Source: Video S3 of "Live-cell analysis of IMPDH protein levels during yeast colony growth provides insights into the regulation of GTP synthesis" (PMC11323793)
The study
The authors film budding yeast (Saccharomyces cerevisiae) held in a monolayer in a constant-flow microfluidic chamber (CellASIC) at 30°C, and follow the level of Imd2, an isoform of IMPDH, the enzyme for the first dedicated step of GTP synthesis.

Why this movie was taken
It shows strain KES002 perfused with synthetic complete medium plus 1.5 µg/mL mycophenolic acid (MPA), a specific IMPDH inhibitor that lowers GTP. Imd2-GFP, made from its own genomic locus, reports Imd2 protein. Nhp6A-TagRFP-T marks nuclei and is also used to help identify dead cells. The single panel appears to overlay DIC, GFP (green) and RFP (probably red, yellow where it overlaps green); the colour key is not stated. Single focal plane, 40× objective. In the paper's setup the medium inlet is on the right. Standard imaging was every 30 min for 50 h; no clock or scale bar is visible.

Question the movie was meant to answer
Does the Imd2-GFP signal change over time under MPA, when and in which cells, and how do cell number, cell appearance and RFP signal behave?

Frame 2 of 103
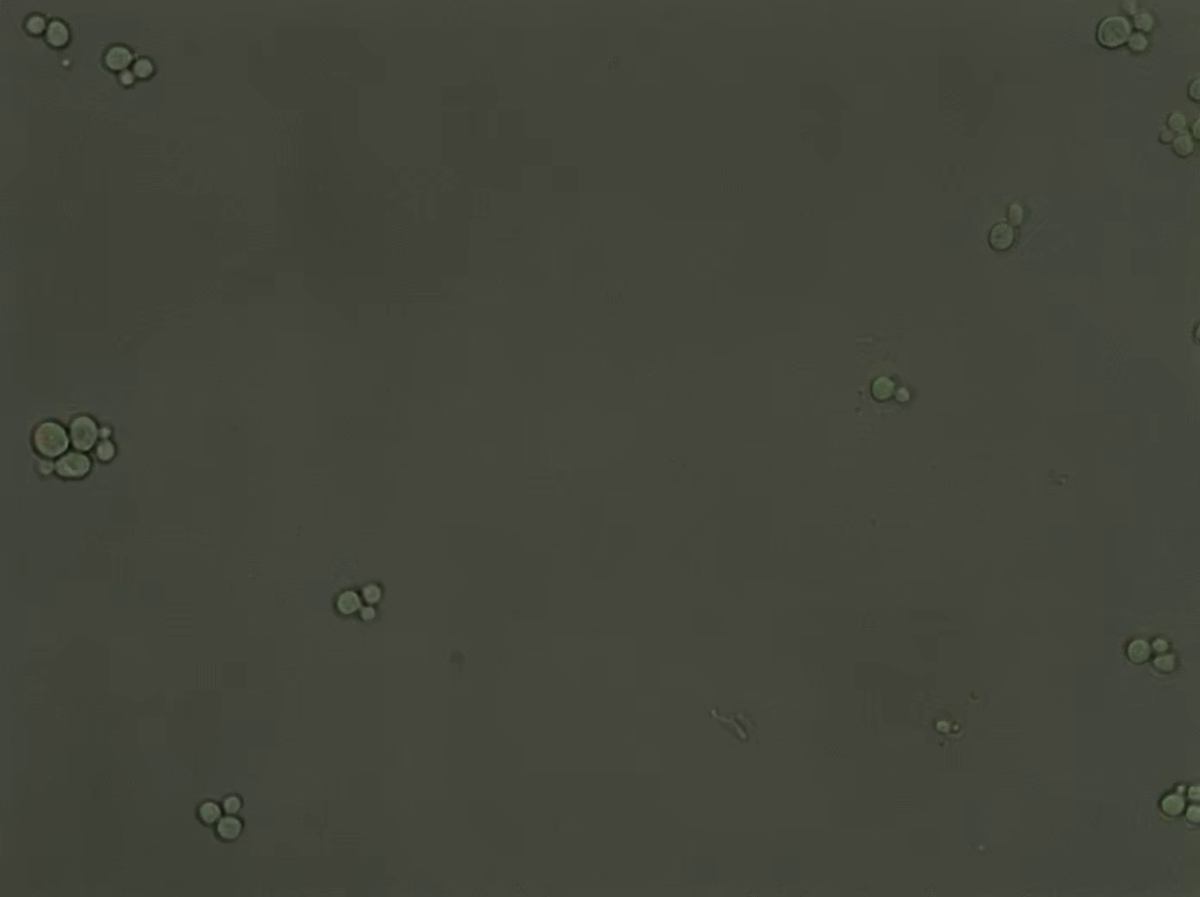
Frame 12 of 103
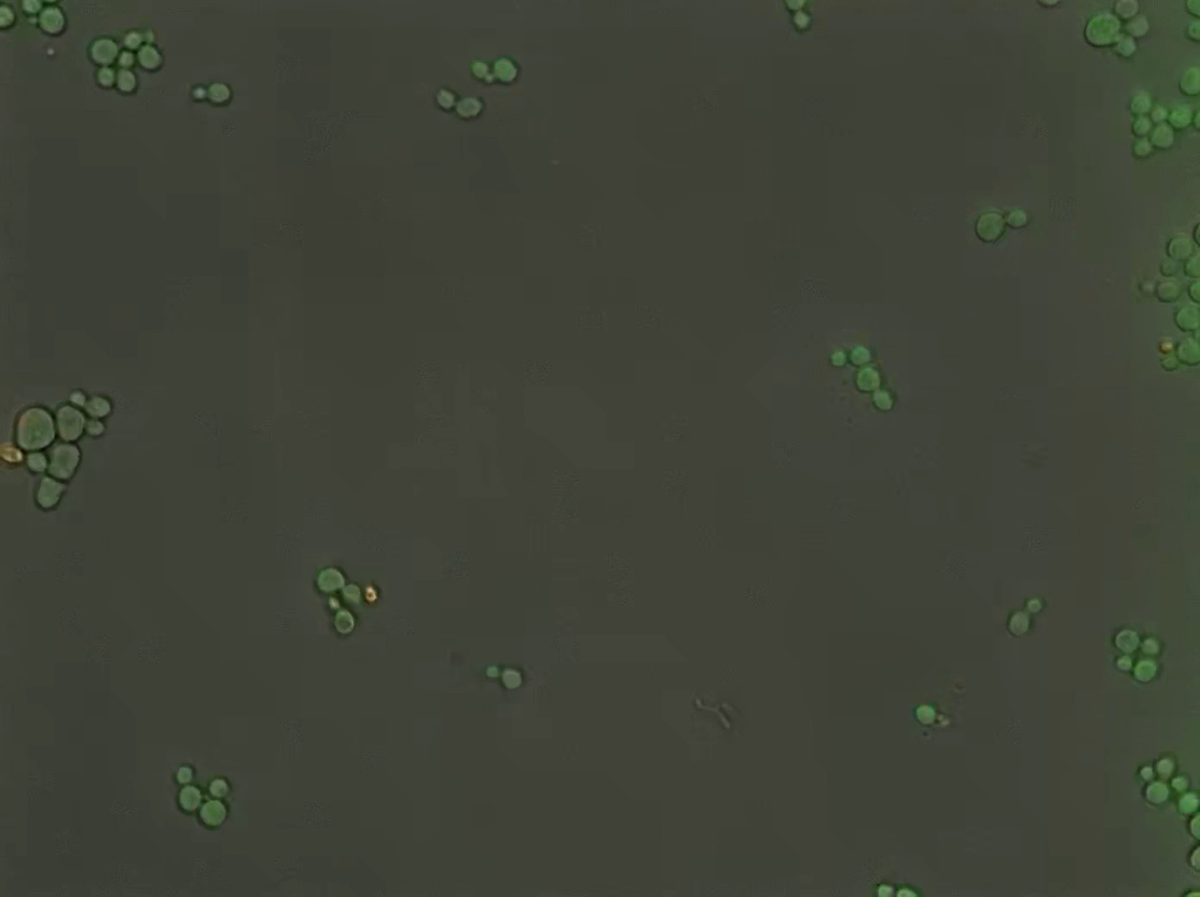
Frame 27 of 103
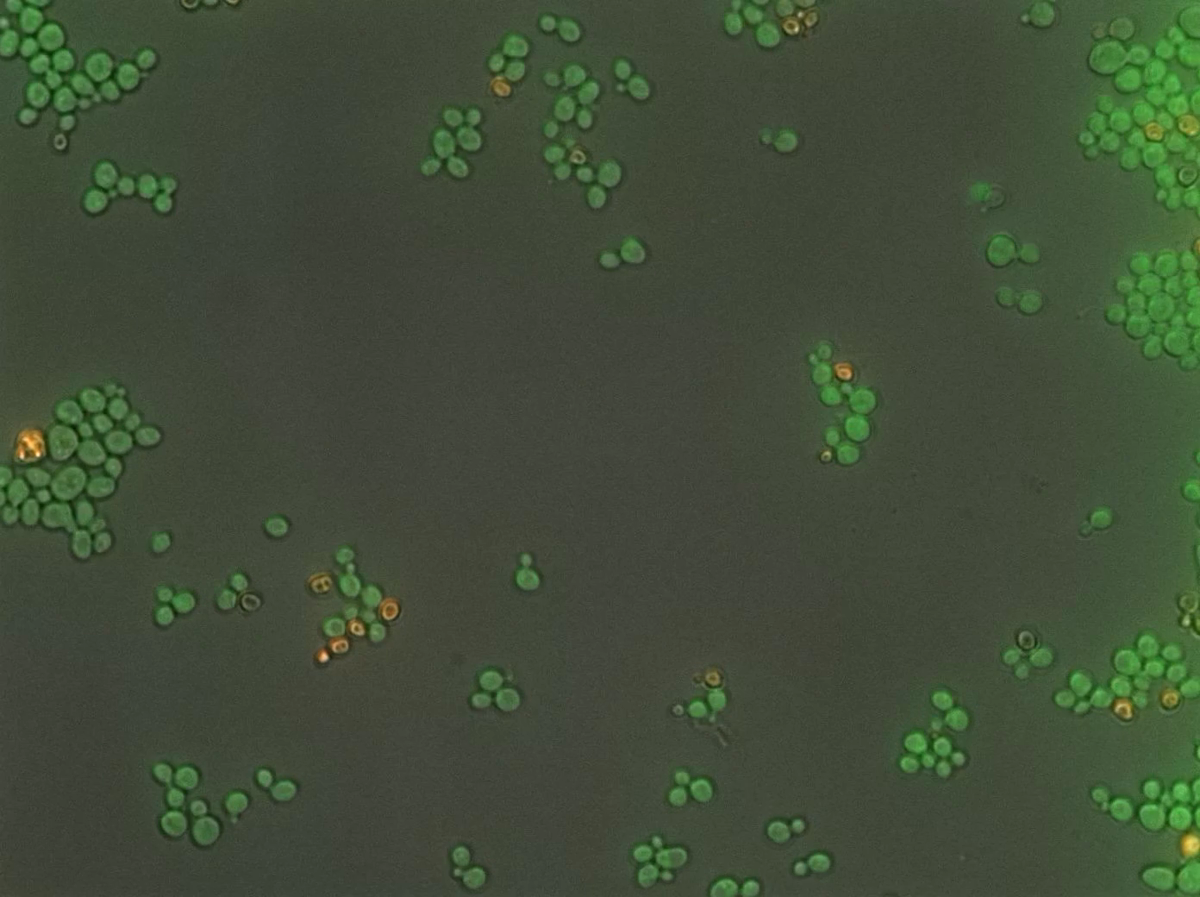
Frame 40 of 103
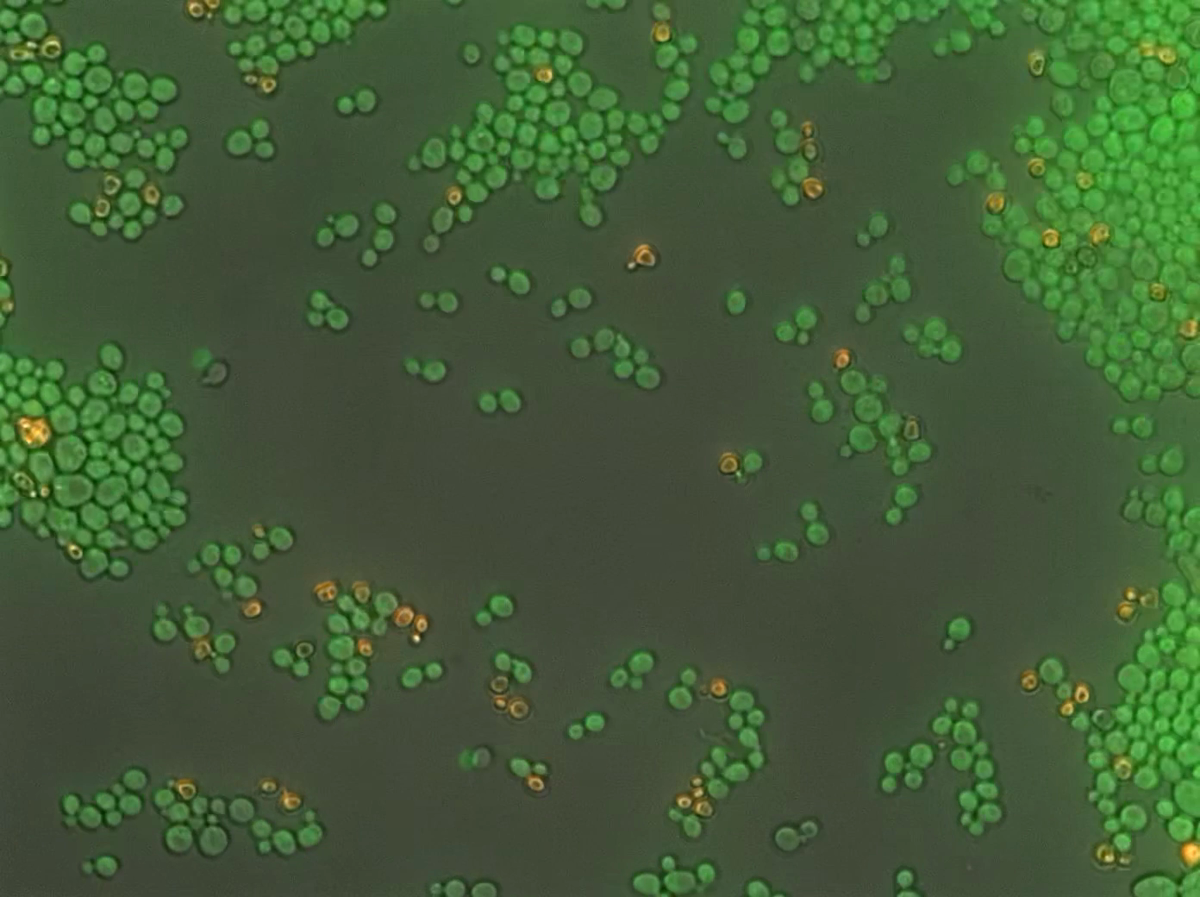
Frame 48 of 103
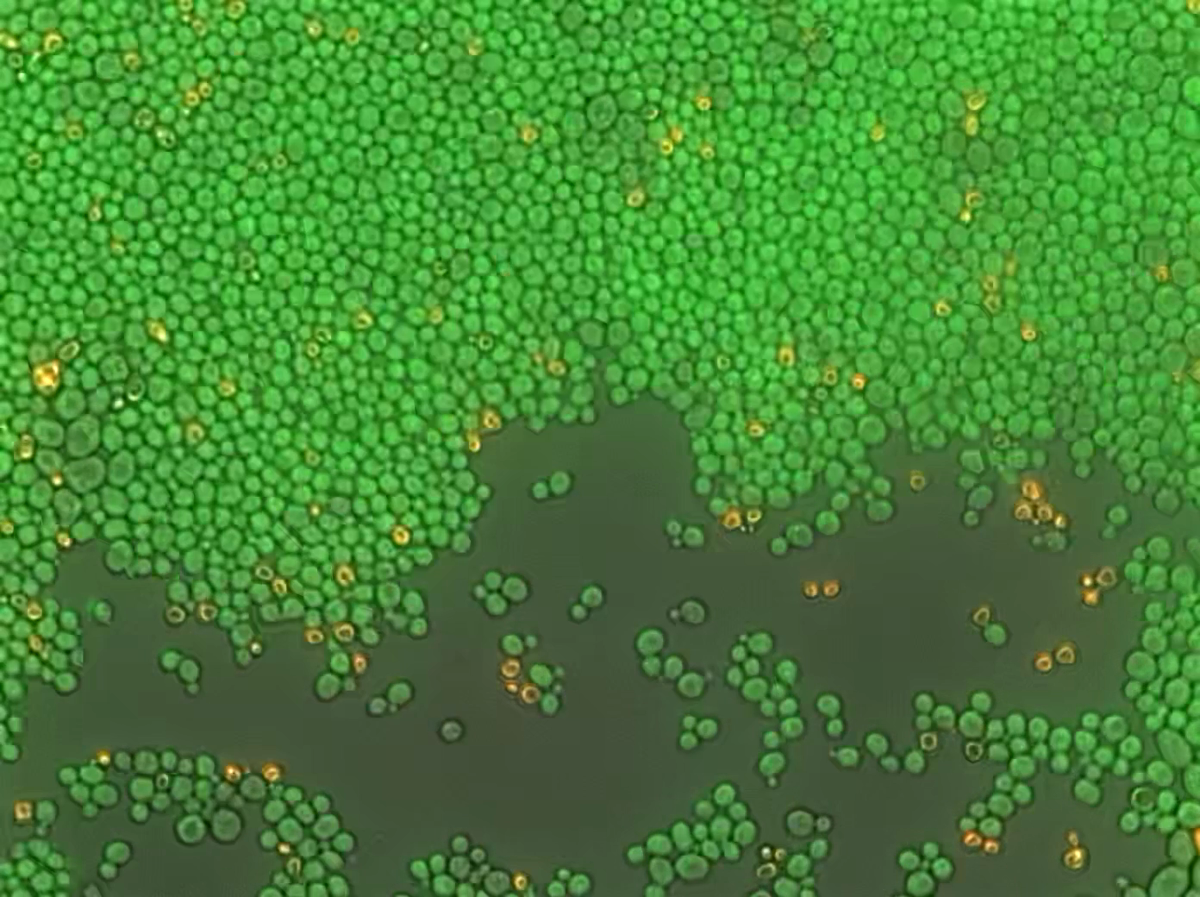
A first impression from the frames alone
Early death under MPA is concentrated in particular lineages. Seen: the central-left group, from one mother-bud pair, contains several RFP-bright bodies by frames 15-21 and keeps adding them, while the lower-left group at similar density goes on budding with almost none until about frames 33-38. Both groups turn on Imd2-GFP. Inference: vulnerability may be inherited over several divisions, for example through founder age, mitochondrial state, an unstable genome or an initial GTP or ribosome deficit, and is not set by failure to induce Imd2. Only a few founders are visible and daughters wash away, so chance is possible.

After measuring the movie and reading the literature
Early cell deaths clustered in one yeast family
In one movie of yeast under a drug that lowers GTP, one founder cell and most of its first offspring died within half a day while neighbouring families grew, but the surviving branch then did well, a second drug movie shows no such clustering, and similar family deaths occur without the drug.

Yeast under mycophenolic acid must cope with scarce GTP. Are some families doomed while others thrive? What could not be tested comes first: founder age, mitochondria and GTP were never measured, and one affected family cannot show inheritance. The available repeat, a second MPA movie, came out against the claim: its deaths are spread 1, 0, 1 and 1 over four families in the same window (p = 0.89, with little power).

In Video S3 the clustering itself is real. In the central-left family, two touching cells become GFP-empty ghosts at frame 9, a daughter and its bud at 12-13, another green daughter at 19 and the large mother at 23. That is 6 of 9 deaths in six families, where about one was expected. Because touching cells die together, the fairer count is 4 of 7 events; corrected for choosing the worst family, p = 0.018. The lower-left family lost none until frame 35.

The rest of the account is weaker. The family does not steadily add its own dead: one corpse arrives already orange at frame 20, and the pair dying at 31 stems from a newcomer. From frame 24 to 36 the surviving branch shows no native death in about 92 cell-frames, where its early rate predicts 5.6. Stable inheritance over many divisions is therefore unlikely, although selection of healthy cells could look the same.

Nor is the drug required for family-linked death. With guanine and no MPA, a large pair and its elongated bud, intact at frame 12, are all dead by frame 15. Without additions, one large mother in Video S7 has buds that die, as the authors note. My automatic detector missed these cells, so I withdraw its zeros as control evidence. Fig. S5 even shows fewer RFP-bright cells at 50 h with more MPA, in confluent cultures.

Failure to make Imd2 is not a general cause: the mother and a daughter were bright green at frame 18 and died at 23 and 19. Some early victims were dimmer than the mother at frame 7, so slow induction stays open.

The best reading is a sporadically compromised founder with several weak daughters, possibly worsened by MPA; chance with shared death of touching cells is close behind. Published background has daughters of old mothers born prematurely old and recovering a generation later, but other large founders here did well. Fig. 3 plots population induction, not lineage. This is one family, a new case of a known kind. Staining founders for bud scars before MPA and following many pedigrees, pairs counted once, would decide it.

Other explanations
1. Chance plus shared fate of touching or connected cells, about 35%. For: only 4 events, borderline corrected p = 0.018, S6 homogeneous. Against: p = 0.0003 if deaths count singly.

2. Defect inherited stably over many generations, about 5%. Against: 0 native deaths in about 92 later cell-frames, 5.6 expected at the early rate. Selection of healthy cells could mimic recovery.

3. Local position or contact with dying cells, about 8%. For: ghosts touch, and an arriving pair beside A dies at 31. Against: survivors touch corpses for many frames, and a pair nearby stays healthy until about 36.

4. A transient founder effect specific to MPA, about 7%. For: two MPA movies have early deaths; S1 has none clear. Against: S2 and S7 have family deaths without MPA. S3 without family A has 0.44 deaths per 100 cell-frames, S6 0.54; I have no matched rate from controls.

5. Failure to induce Imd2 is unlikely as a general cause: cells bright at frame 18 died at 19 and 23. Dimmer cells at frame 7 leave slow induction open.

6. Washed-in bodies or display artefact explain about 3 later bodies, not the six deaths watched in place.

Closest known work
Nearest opened: PMC11323793, the source (passages). Same: buds of one large mother die. Differs: no MPA, one anecdote, no count by family. What is left as new: a count of early deaths by family in S3, with recovery of the survivors.

PMC7598927 (passages opened; a model with experimental background). Same: daughters of old mothers are born prematurely old and their daughters recover. Differs: no drug.

Found, not opened: PMC4503340 (variable senescence in telomerase-negative lineages); PMC6241136 (nongenetic heterogeneity in growth and heat tolerance); PMC8245502 (single-cell mRNA under MPA and guanine).

Seven title-and-abstract searches gave no report of family-clustered death under MPA.

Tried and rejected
Texture segmentation for live counts: merged cells, not used.

Red-minus-green detection of dead cells: a fixed threshold was confounded by display scaling; the background-relative version gave zero in S2 and S7 at frames 13-17, yet dead cells are visible there. Its zeros in controls are therefore not evidence of absence, and I withdraw that use; dense frames also gave false hits.

Counting all dead bodies in A as natives: rejected, some arrived.

Stable inheritance: weakened by 0 native deaths at frames 24-36.

MPA-specific family death: weakened by S2 and S7.

